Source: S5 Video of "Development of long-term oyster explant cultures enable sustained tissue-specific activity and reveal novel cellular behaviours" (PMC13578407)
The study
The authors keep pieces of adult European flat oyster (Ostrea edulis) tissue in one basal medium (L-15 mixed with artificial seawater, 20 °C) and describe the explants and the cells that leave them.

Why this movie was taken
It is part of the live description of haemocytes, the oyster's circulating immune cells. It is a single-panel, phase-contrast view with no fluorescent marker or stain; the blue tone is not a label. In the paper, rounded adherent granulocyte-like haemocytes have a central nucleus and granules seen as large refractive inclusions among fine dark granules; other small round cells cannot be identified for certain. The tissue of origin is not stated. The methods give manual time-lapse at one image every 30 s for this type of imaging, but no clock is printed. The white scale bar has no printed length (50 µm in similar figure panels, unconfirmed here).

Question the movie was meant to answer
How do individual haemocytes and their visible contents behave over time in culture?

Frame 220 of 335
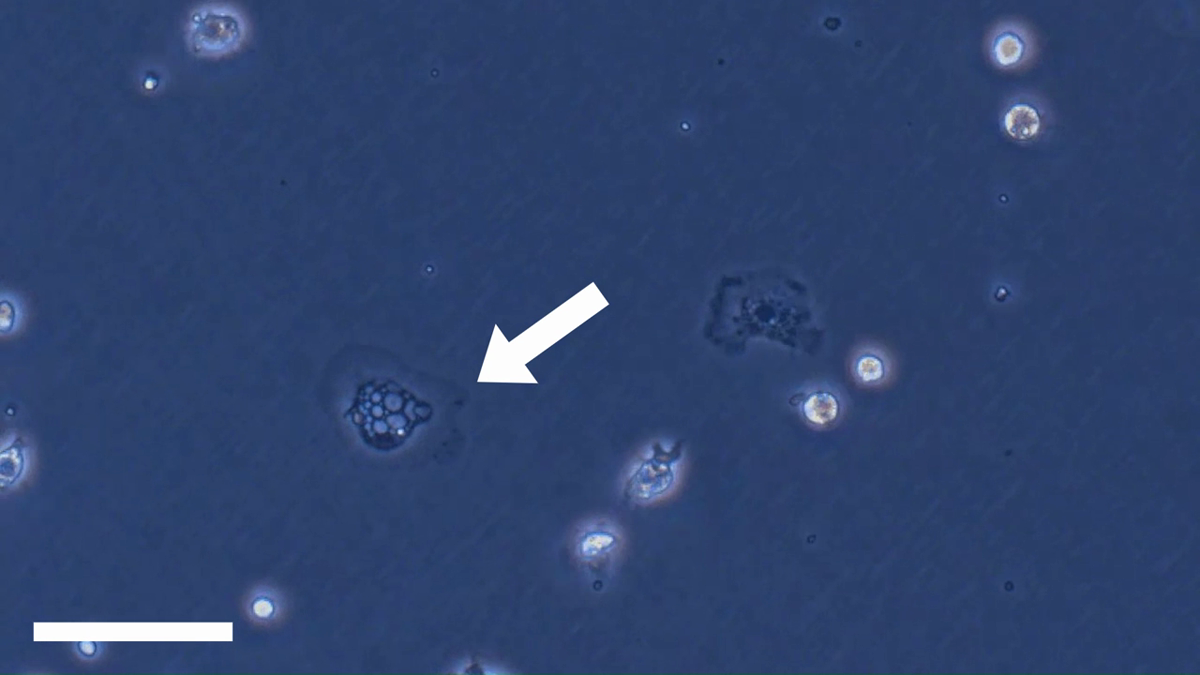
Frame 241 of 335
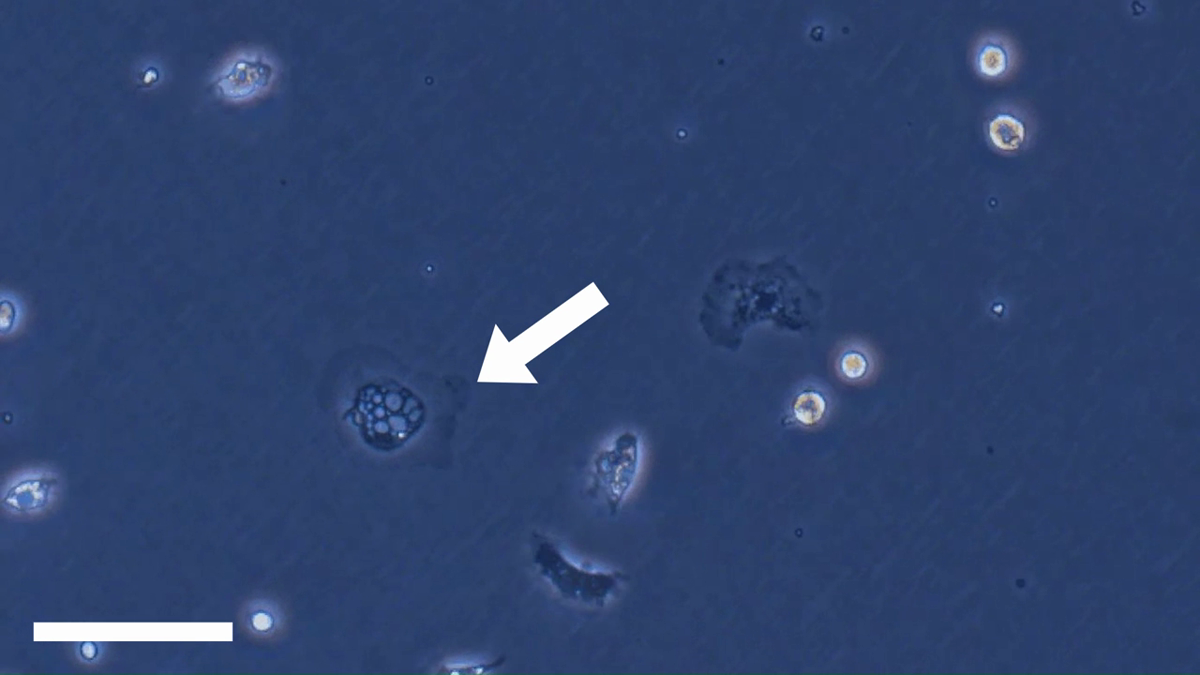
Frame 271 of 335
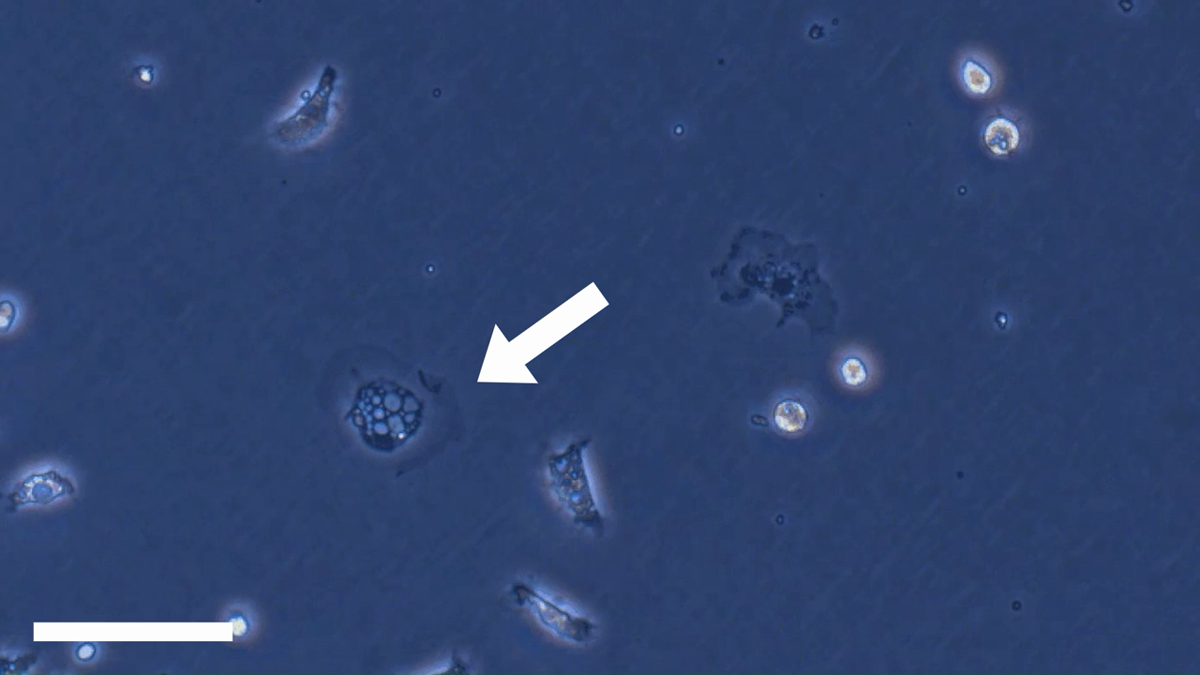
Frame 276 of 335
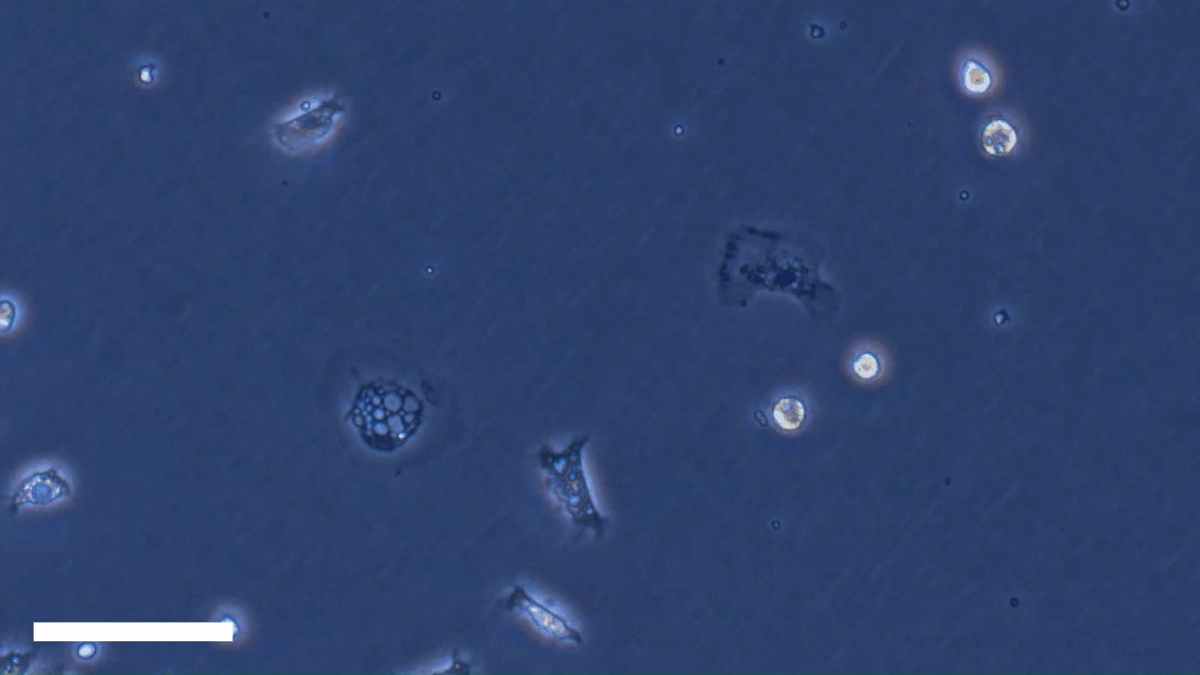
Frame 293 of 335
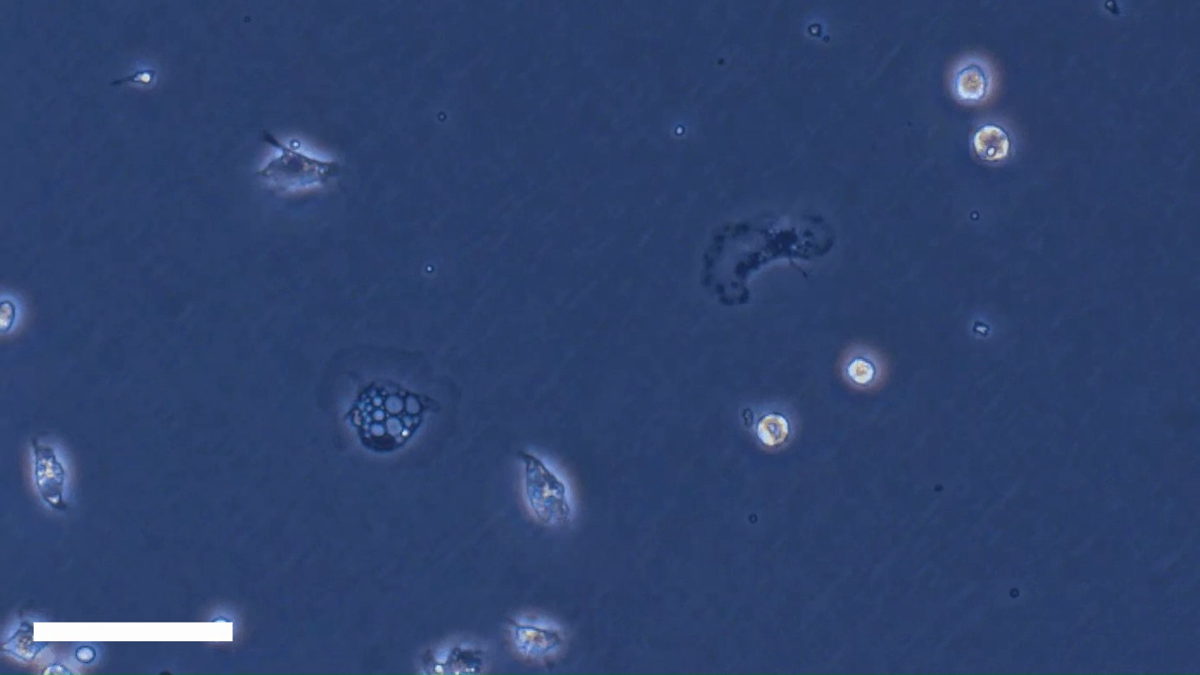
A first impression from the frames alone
New compartments dent neighbouring vacuoles but are not seen to fuse; one shrinks and becomes lobed. Seen in the closer views behind the notes: the second ring bends its neighbour into a crescent (about 211-237), the neighbour later recovers, and the newcomer loses about 40% of its visible area by 271 and looks lobed or double by 293. The third arrival dents a vacuole again. A dark line remains between compartments. Inference: the compartments are closed and under pressure, and the cell packs them and concentrates their contents rather than merging them at once. Tilt or a focus change could mimic the shrinkage.

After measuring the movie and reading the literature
Newly swallowed droplets shrink inside an oyster immune cell
In one oyster blood cell, the two freshly engulfed droplets that could be followed each lost about three quarters of their visible area, further than any older compartment measured over the same frames, and one of them first dented an older neighbour without visibly merging with it.

Everything below comes from one cell and three uptake events. Volume, mixing of contents and ion transport cannot be tested in this unlabelled two-dimensional movie.

A vacuole-filled oyster haemocyte takes up fluid at its thin edge: dark ruffles close into phase-dark rings that move to the central vacuole cluster. I followed their fate using only the roughly 78 separate exposures in the 335-frame file.

The second ring touches the cluster near frame 200 and bends the outer vacuole into a crescent (frames 219-240, solidity 0.97 falling to about 0.83), then slides sideways. The neighbour rounds up and regains its area by about 258-283. A dark line separates them in each exposure and the neighbour gains no extra area, so they do not visibly merge. The third arrival dents the same neighbour again. Denting was thus seen in 2 of 3 arrivals.

Both arrivals that could be followed shrink. The second goes from 133 px^2 at frame 210 to 69 at 270 and about 37 at 335; the first from 63 at frame 120 to 14 at 168. I tested this against older vacuoles over matching frames: median ratios were 0.90 and 0.88, and none fell as far as the newcomers (0.23 and 0.28). Two of 15 controls did halve in the later window, but which ones depends on the segmentation threshold. The largest vacuole and the sharpness index show no trend.

The "lobed or double" look near 293 is insecure. Small vesicles already lay beneath the newcomer; one enlarges at 283-288, lies against it at 292, and two bodies are separate by 300. Contact, brief fusion and fission cannot be told apart, so absence of fusion holds only for the large neighbour.

The best explanation is ordinary macropinosome resolution, known from mouse macrophages, whose fresh vacuoles lose about 80% of their volume in 15 min by ion and water efflux. A comparable volume loss here is inferred. Rounding in depth probably adds to the early drop, because the dented neighbour itself changed area reversibly. Concentration of contents and internal pressure are not shown.

The paper reports the uptake as likely endocytosis and a mode of granulation; the passages read do not mention what becomes of the compartments. Its figures could not be opened. I found no bivalve precedent. This is a new case of a known process; its modest interest is that fresh uptake shrinks rather than persisting as a large granule.

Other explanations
1. Change of shape or tilt: a body flat in the thin margin rounds up or turns edge-on in the thick centre, so area falls at constant volume. FOR: the neighbour's area fell by up to about 40% and recovered, so bulging in depth happens here. AGAINST: continued fall long after entry; same result for arrival 1. Likely adds to the drop before about 245; about 0.18 as the main cause.
2. Focus change or optical halo. AGAINST: constant large vacuole, no sharpness trend, controls near 0.9. About 0.03.
3. Budding, fission or kiss-and-run transfer to small vesicles. FOR: a small neighbour enlarges at 283-300 beside newcomer 2. AGAINST: most of the fall (133 to 69 by 270) comes earlier, and arrival 1 has no visible growing partner. Likely secondary; about 0.09.
4. Identity swap after 292. The two bodies are 37-73 and 32-40 from 300 onward, so shrinkage survives either assignment.
5. General shrinkage of all vacuoles. Controls fall only about 10% in median; rejected as the main cause.
6. Fusion with a large vacuole hidden in projection. AGAINST: separate outlines and a dark line in each exposure.

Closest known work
Nearest, opened by keyword passages: PMC9203271. Mouse macrophage macropinosomes shrink to 20% of volume within 15 min by Na+/Cl- efflux and concentrate dextran. Same: fresh vacuoles shrink over minutes. Differs: mammal, 37 C, tracer and measured volume; here oyster, unlabelled, area only.
PMC9630563 (opened by keyword passages): review of macropinosome resolution; shrinkage, crenation, tubulation and vesiculation, with lysosome fusion as the alternative route. Same: shrinkage. Differs: no bivalve and no denting in the passages read.
PMC8355319 (not opened, search listing): ruffles colliding to form macropinosomes; the uptake step only.
Left as new: the same sequence followed in an oyster haemocyte, with a crowded old vacuole dented and recovering while the newcomer shrinks. Four searches on oyster, bivalve, mollusc or crowded-vacuole uptake returned no live bivalve study of this.

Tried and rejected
A first crop missed the upper half of the cluster, redone in a check. The first watershed split the large vacuoles because of their inner phase texture, redone with hand-placed seeds. Even there the crescent area jumps between exposures (121 at 215; 101-127 at 223-232) because the outline sometimes cuts it, so solidity and pictures carry the dent claim. At 296 the newcomer outline (88, solidity 0.77) includes the satellite. Rim contours of newcomer 2 at about 253-300 and of the lower vacuole leaked and were not used. Satellite areas before 300 are below what the method measures. Arrival 1 at 172-176 jumped to the bright granule. My earlier summary of a check ("most within +/-25%") is replaced by the matched-window counts of a check, where outliers such as 1.79 and 0.48 depend on seed threshold.

